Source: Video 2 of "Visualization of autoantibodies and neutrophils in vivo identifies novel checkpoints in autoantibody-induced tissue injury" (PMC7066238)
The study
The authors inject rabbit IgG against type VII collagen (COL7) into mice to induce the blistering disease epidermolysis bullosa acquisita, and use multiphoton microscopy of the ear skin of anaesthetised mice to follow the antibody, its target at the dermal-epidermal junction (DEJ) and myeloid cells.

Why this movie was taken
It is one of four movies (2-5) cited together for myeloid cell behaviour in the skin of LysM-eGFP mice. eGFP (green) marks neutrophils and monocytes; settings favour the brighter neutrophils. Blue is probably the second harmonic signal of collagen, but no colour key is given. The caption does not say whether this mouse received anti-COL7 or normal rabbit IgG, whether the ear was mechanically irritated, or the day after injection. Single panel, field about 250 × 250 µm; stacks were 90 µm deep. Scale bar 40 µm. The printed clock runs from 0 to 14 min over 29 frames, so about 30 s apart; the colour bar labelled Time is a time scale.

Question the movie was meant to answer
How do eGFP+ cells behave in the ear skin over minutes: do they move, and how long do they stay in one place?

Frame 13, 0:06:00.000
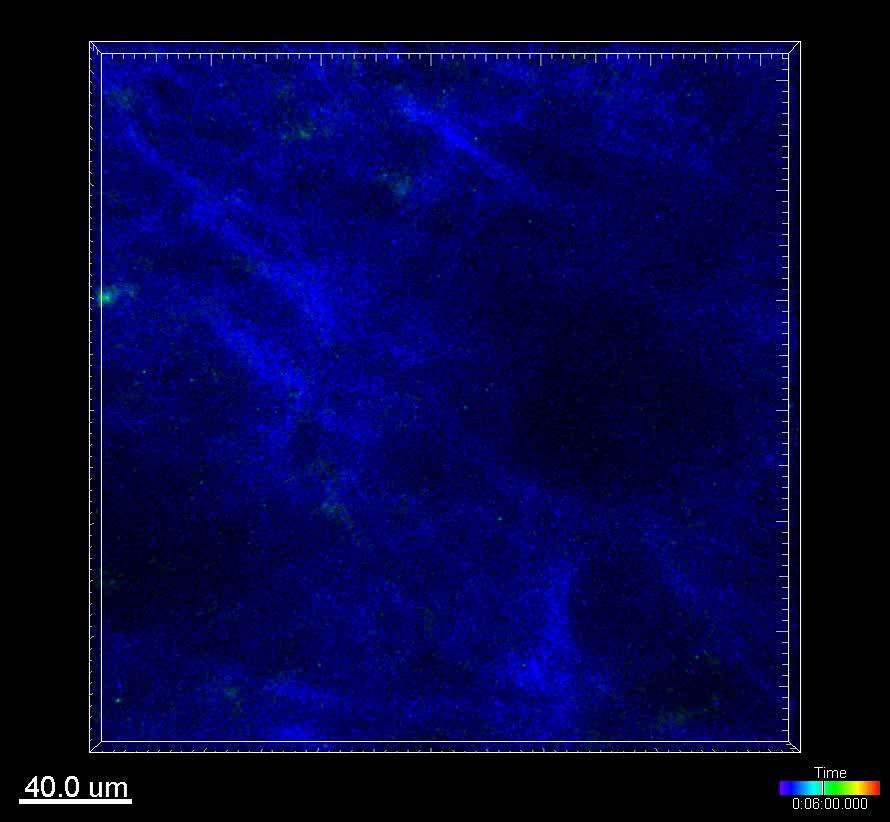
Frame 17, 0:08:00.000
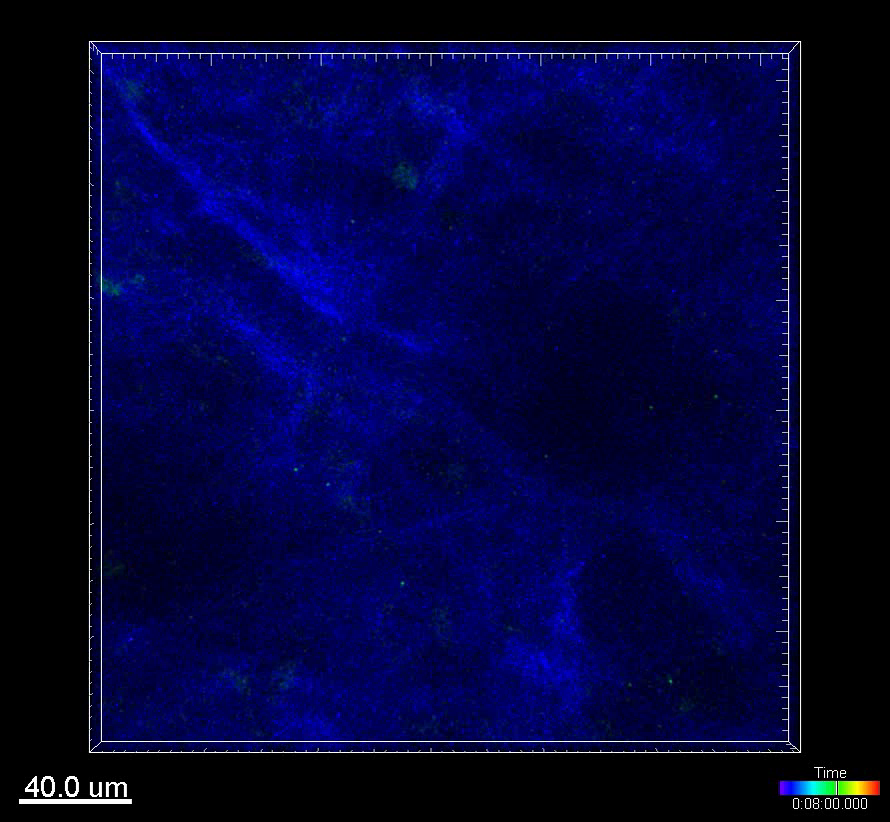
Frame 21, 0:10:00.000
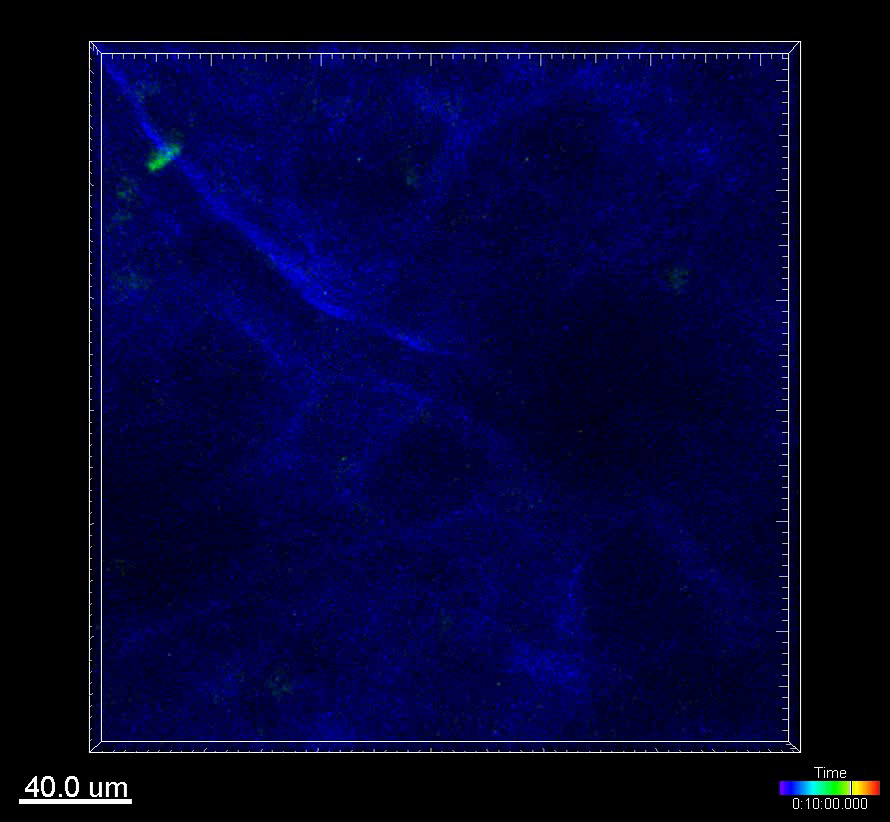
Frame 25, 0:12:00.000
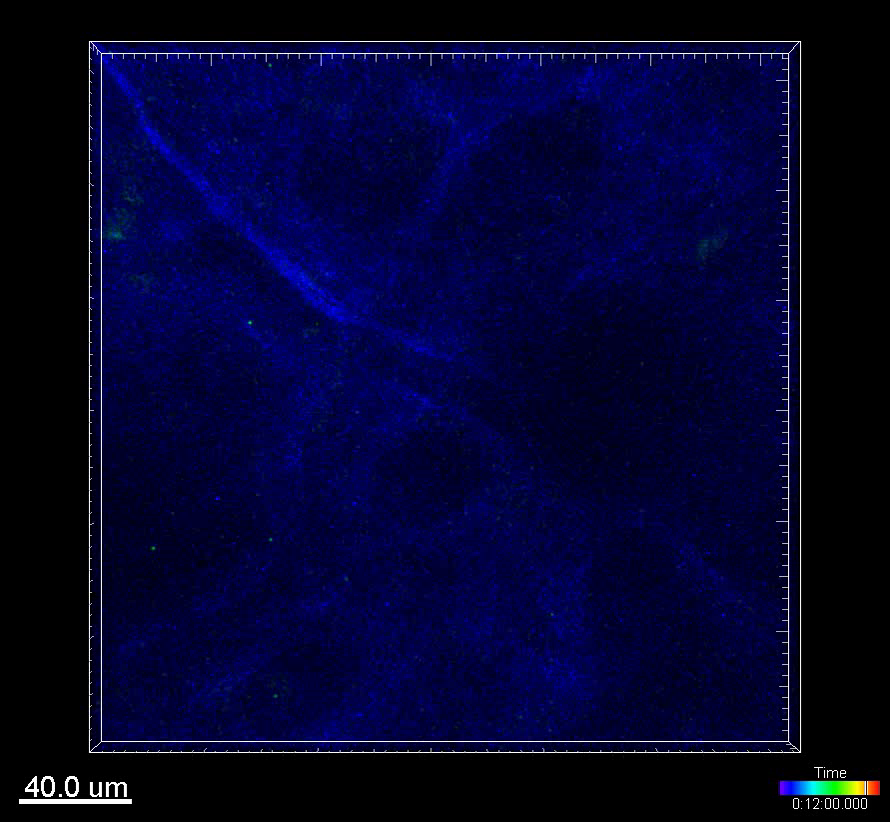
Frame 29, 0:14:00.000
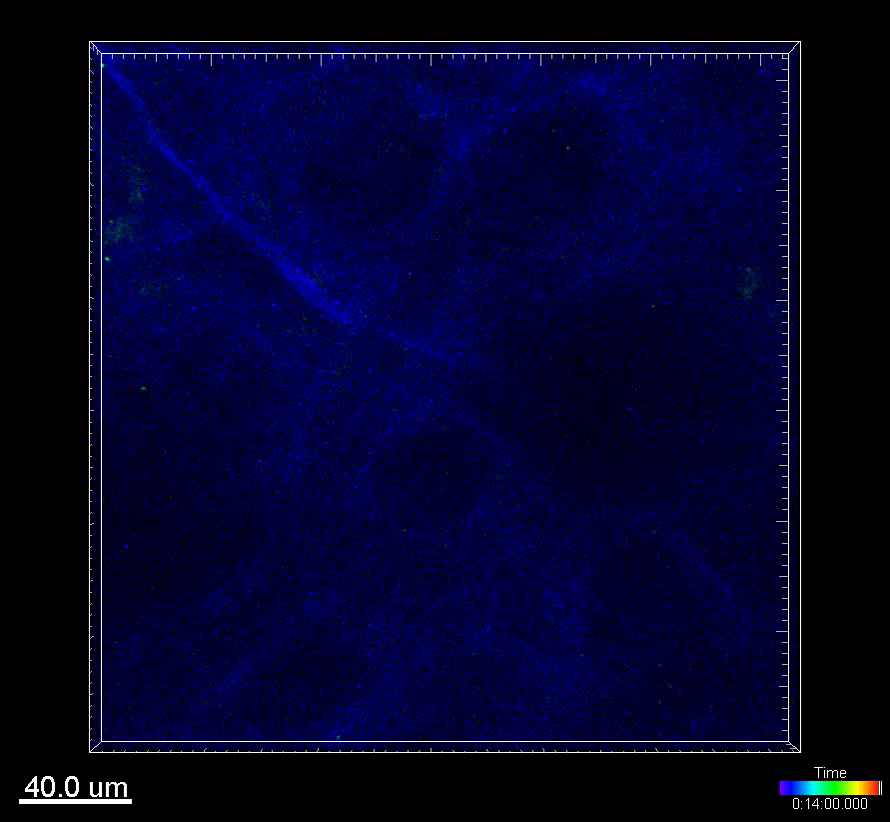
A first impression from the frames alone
A very bright, deforming leukocyte visits for at most about 90 s. A very bright eGFP+ cell, probably a neutrophil, is absent at 9:00, wedge-shaped at 9:30, a dimmer short bar across the bundle at 10:00 and gone by 10:30. The bundle and nearby faint cells stay visible, so tissue depth drift explains neither arrival nor loss well. If it is one cell, it covered about 25 µm in 30 s (about 50 µm/min), fast for crawling. A brief stop in a small vessel, rapid passage through the imaged depth, or two different cells would all fit. Because other cells are sessile or slower, it may reveal a class of fast cells that 30 s sampling mostly misses.

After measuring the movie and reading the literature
A bright white blood cell passes briefly through
Once in this movie of mouse ear skin, a very bright immune cell (or possibly two) appears in two pictures taken 30 seconds apart and is then gone, most simply because a crawling neutrophil crossed the thin layer of tissue that the movie shows.

Three needed tests cannot be run on these files: z-slices to show that both blobs are one cell, a vessel dye to place it, and a marker to name it. What follows is one event, seen in 2 of 29 frames.

The event is real. In frames 17-19 the left margin holds only faint, nearly still green cells. At 9:30 a wedge-shaped cell, 17.5 by 9.6 um and partly at the top of the display range, stands beside them. At 10:00 a compact bar, 14 by 6 um with about 40% of the total signal, lies 26 um away. At 10:30 neither is seen. Nearby collagen shifts by at most 0.3 um per frame and correlates at 0.92-0.93, so tissue drift is excluded here. A weak signal about 6 um from the first position in frame 24 reaches one sixth of the cell's brightness; it may be a faint resident.

If it is one cell, it moved 52 um/min. The simplest reading (about 55%) is a bright leukocyte, probably a neutrophil, crawling through a thin slab. The drawn box suggests about 12 um of depth, given an assumed viewing angle, so a cell could leave by its own movement in depth within a minute or two. The bar's axis lies near the path, but that is weak evidence.

Other movies help only in part. In video 4, one of three other time series, a bright elongated cell averages 24 um/min with a largest step of 43 um/min, and another cell fades in while tissue is steady. But only 1 of 88 linked steps there reaches 20 um in 30 s, and none verified reaches 26 um. Two other cells fade out in video 4 as the collagen signal falls, so drift may be the cause. No second two-frame visit was verified in any movie. In this movie, other steps have a median of about 7 um/min, and the only other large one falls at a tissue jump.

Two separate cells (about 23%) or a blood-borne cell (about 19%) therefore stay open.

The source paper says that stays of these cells at the antibody are short-lived, citing these videos, but gives no speeds or dwell times; Fig. 5 shows counts and static stacks. Antibody is not visible here and treatment is not stated. The nearest published behaviour is sausage-shaped neutrophils crawling in skin capillaries near infected beads; LysM-eGFP neutrophils in footpad had a median of about 8 um/min.

Conclusion: a real, brief passage, probably ordinary. The proposed class of fast cells rests on one event and is not supported.

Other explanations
Two different bright cells, each seen once (about 23%). For: 26 um apart, edges 14 um apart, different shape and brightness, speed above all verified steps. Against: no cell this bright in frames 9-19 or 22-29, so two in adjacent frames would be a coincidence unless they share a vessel. Untested. 
Blood-borne cell that rolled or stopped briefly in a vessel (about 19%). For: high apparent speed, nothing before or after; a crooked tube-like green structure in frame 1 may be a vessel, but elsewhere in the field. Against: sharp cell shape in two frames. Untested: no vessel label. 
Tissue drift or refocus (about 2%): tested at these frames and rejected. 
Detector, splice or compression fault (below 1%): cell-sized in two frames, neighbours unchanged. 
A separate class of fast cells: not supported; 1 two-frame event here, and one video 4 track takes steps of 9 to 43 um/min equivalent within itself, so fast and slow are not separate groups there (n = 1 cell).

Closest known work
All opened in passages unless stated. 
PMC7066238 (source, text read): short stays stated from these videos; no speeds. 
PMC4192594 (nearest behaviour): neutrophils in mouse skin capillaries under 10 um wide, sausage-shaped, crawling back and forth along lines near S. aureus beads. Same: elongated bright cells in skin. Differs: infection, labelled vessels, followed cells; absent with sterile beads. No speed found in the passages. 
PMC2645696: LysM-eGFP neutrophils in infected footpad, median track velocity about 8 um/min, instantaneous SD about 4. Same reporter and method; much slower. 
PMC9606225: same EBA model, counts in 90 um stacks, no live tracks in passages read. 
PMC11810868: neutrophil passage in vessels of psoriatic ear skin. 
PMC9038224 and PMC6250837: reviews; fast amoeboid movement, no matching speed found. 
Left as new: only one unexplained high displacement, without cause or context.

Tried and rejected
Time axis really being a depth series: thought unlikely, because blue loss slows from -0.143 to -0.014 per frame and lateral jumps occur at separate frames; settling, drift or bleaching fits better, not proven. 
Faint resident cell brightening: unlikely, faint cells stay beside it. 
Automatic isolation test (blob over 20 um from any blob in the previous or next frame): 9 of 42 detections in this movie, 30 of 400 in video 3, 21 of 117 in video 4, 33 of 147 in video 5. It is not specific: it also picks up faint cells crossing the threshold, so it does not show that visitors are common. 
Video 4 fade-out at frames 16-20: dropped as support, blue falls at the same time. 
Video 4 cells touch at frames 11-12, so identity after that is less certain; only steps before it are used for the 43 um/min value.

